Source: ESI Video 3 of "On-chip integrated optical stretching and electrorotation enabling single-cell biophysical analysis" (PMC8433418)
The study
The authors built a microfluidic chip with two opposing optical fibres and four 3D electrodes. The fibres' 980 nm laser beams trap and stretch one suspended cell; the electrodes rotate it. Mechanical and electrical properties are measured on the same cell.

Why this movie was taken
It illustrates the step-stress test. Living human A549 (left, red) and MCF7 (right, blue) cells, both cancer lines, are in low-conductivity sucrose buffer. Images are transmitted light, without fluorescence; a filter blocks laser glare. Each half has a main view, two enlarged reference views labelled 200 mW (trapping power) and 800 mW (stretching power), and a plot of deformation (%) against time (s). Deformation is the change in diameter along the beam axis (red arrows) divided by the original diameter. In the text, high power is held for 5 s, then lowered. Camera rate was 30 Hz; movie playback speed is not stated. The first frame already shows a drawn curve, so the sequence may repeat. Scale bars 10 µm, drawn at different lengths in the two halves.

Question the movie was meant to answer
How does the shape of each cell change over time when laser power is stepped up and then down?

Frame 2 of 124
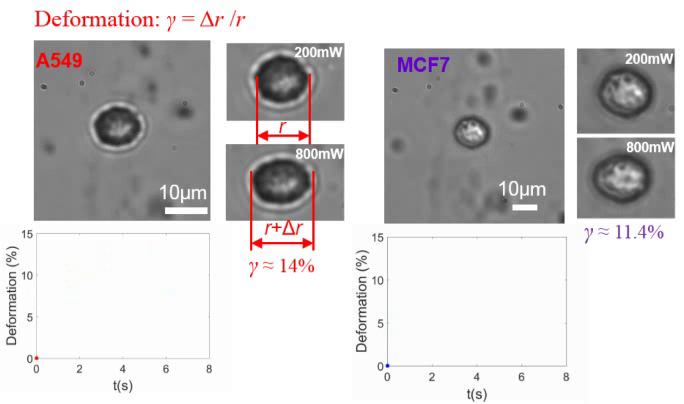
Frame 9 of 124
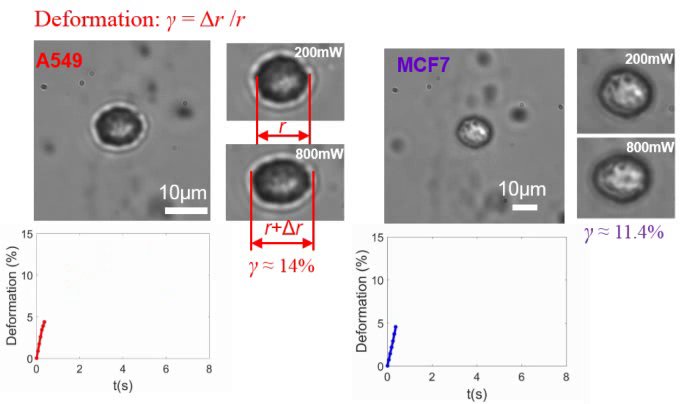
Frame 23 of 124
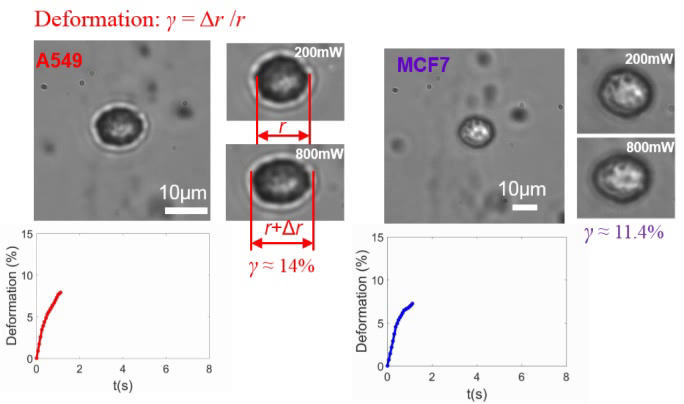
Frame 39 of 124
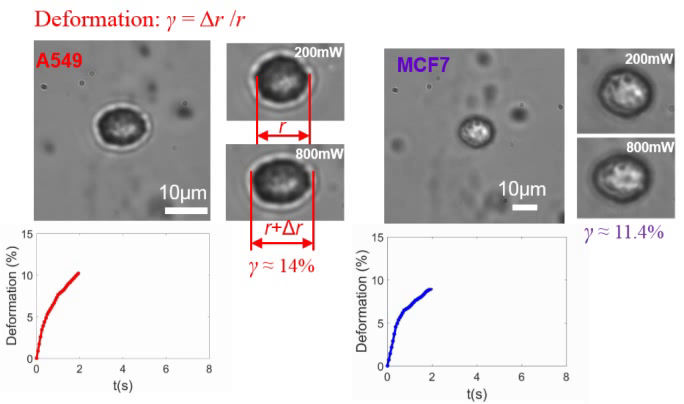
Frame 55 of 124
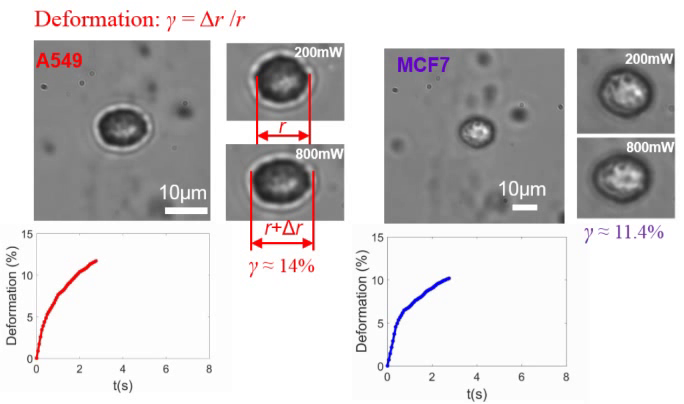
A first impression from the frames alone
The visible cells stretch far less than the plotted deformation. Seen: the plots peak near 13.5% (A549) and 11.4% (MCF7). By my outline estimates, A549 lengthens by at most about 6% and MCF7 by 1-2% from the 0 s view. A549 also shows no snap-back when its curve drops sharply. Inference: the published number may use another edge (halo or inner boundary), another reference image, or views out of step with the plot. If the outlines are right, compliance is overestimated about twofold in A549 and more in MCF7, and the cortex is stiffer than reported. Main weakness: MCF7 is small on screen and compressed, so sub-pixel errors matter.

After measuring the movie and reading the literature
Filmed cells stretch less than their plotted curves
In a film of two cancer cells being stretched by laser light, both cells lengthen less than half as much from the first picture as the graphs beside them say; part of the gap comes from a first picture that is probably already stretched, and for one of the two cells the rest depends on which edge is measured.

Two limits first. The raw recordings and laser log are not available, so how the curves were traced cannot be tested. And one fixed edge rule does reach the published value in one of the two cells.

A cell held between two laser beams should lengthen along the beam, and this lengthening sets its calculated stiffness. The reader claimed that the filmed cells lengthen less than the curves show. Against the displayed 0 s view this holds in 2 of 2 cells. The curves peak at 13.5% (A549) and 11.4% (MCF7); registering each cell onto its first view gives at most 6.2% and 3.3%. Contours agree: 5-9% and -1 to 2%. Injected stretches of 11-14% were recovered to about one point and dust stayed fixed.

Part of the gap is a late start. MCF7 already sits at its high-power height in frame 2 and drops only when the power falls; A549 is already about 2% longer than in its 200 mW inset. That frame 2 is past baseline is inferred.

From the 200 mW picture, MCF7 lengthens by 7-9% between insets, if zoom is equal, or 4-6% against what seems the same cell in Video 1. No measure reaches 11.4%. A549 lengthens by about 10% by registration, but the dark-ring minimum gives 13.6-16.8%. Its label can therefore be reached, so overestimation in A549 is not established.

Edge placement does look inconsistent. The A549 lines differ by 18% although labelled 14%, and at 800 mW they lie outside the steepest edge, on a weak fit. In Fig. 2 the ticks move from inner to outer rim. This is a likely cause, not a demonstrated one. The main rival is that the curves come from another cycle or an average: the A549 view shortens from frame 75 while its curve rises, and shows only a small, early step at the plotted fall. MCF7 falls in step with its curve.

In Video 2, 5 of 5 cells lengthen less than the range plotted for their type, but only one has a clear baseline and none is known to be a plotted cell.

The claim that compliance is overestimated is supported for one cell, MCF7, and open for A549. A stiffer cortex, and any error in the ten-cell averages, are untested. The nearest paper uses one automatic edge rule for all frames and shows an MCF7 cell that barely deforms; another finds strains from under 5% to over 20%. No reanalysis was found. This is a caution about measurement, not new biology.

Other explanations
1. The plot was not made from the displayed sequence (another cycle or cell, smoothed or averaged), about 25%. For: the curves resemble the type averages in Fig. 3d; A549 view and plot disagree in shape and timing. Against: MCF7 falls in step with its plot.

2. A549 was measured correctly on the dark ring from the true 200 mW image, and only the displayed start is late; about 25% for A549. For: inset dark ring +13.6 to +16.8%. Against: the same rule gives only +8.8% in the main view, and the two inset fits disagree with each other. It does not rescue MCF7 (7-9%).

3. Compression or small size hides a true 11-14% stretch of the views, under 2%; injections are recovered.

4. Change in aspect ratio was plotted, about 5%. A549 insets 13.7%, near the label; MCF7 about 9%. The paper defines diameter along the beam.

5. Focus change or rotation alters the rim: A549 area rises 3-4%. Contributes error of either sign.

(1 and 2 can overlap with the main explanation.)

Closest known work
Nearest: PMC6189960 (optical stretcher review; opened): one automatic edge rule for every frame, about 100 nm resolution, and an MCF7 cell at 650 mW per side with 'only a small deformation'. It does not examine this study.
PMC8433418 (source; opened): reports the strains, not the mismatch.
PMC4819226 (opened): sub-pixel contours, MCF7 and MDA-MB231, ellipticity change from under 5% to over 20%, so 11% is possible for such cells.
PMC6997265 (opened): automatic edges; a twofold strain change means a twofold modulus change.
Six searches found no comment or reanalysis. That edge choice affects measured strain is general knowledge; what is left as new is only the mismatch in this one movie.

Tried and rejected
MCF7 inner rim: unstable, discarded. Unmasked steepest edge on A549 insets: caught by labels and lines. A549 inset halo peak: fit locked on a wrong ellipse (length equal to or below the width), discarded. A549 inset dark ring: kept, because it goes against the finding, although its two fits differ (13.6 and 16.8%). Video 2 MCF7 steepest edge and MCF10A halo: failed injection. Video 1 frame 177 against main frame 2: failed fit (corr 0.34). First contour script: no output. Frame 1 excluded as an end-of-sequence frame. Equal zoom of the insets could not be tested independently. Corrected from the first version: six searches, not seven; and the A549 claim is narrowed.

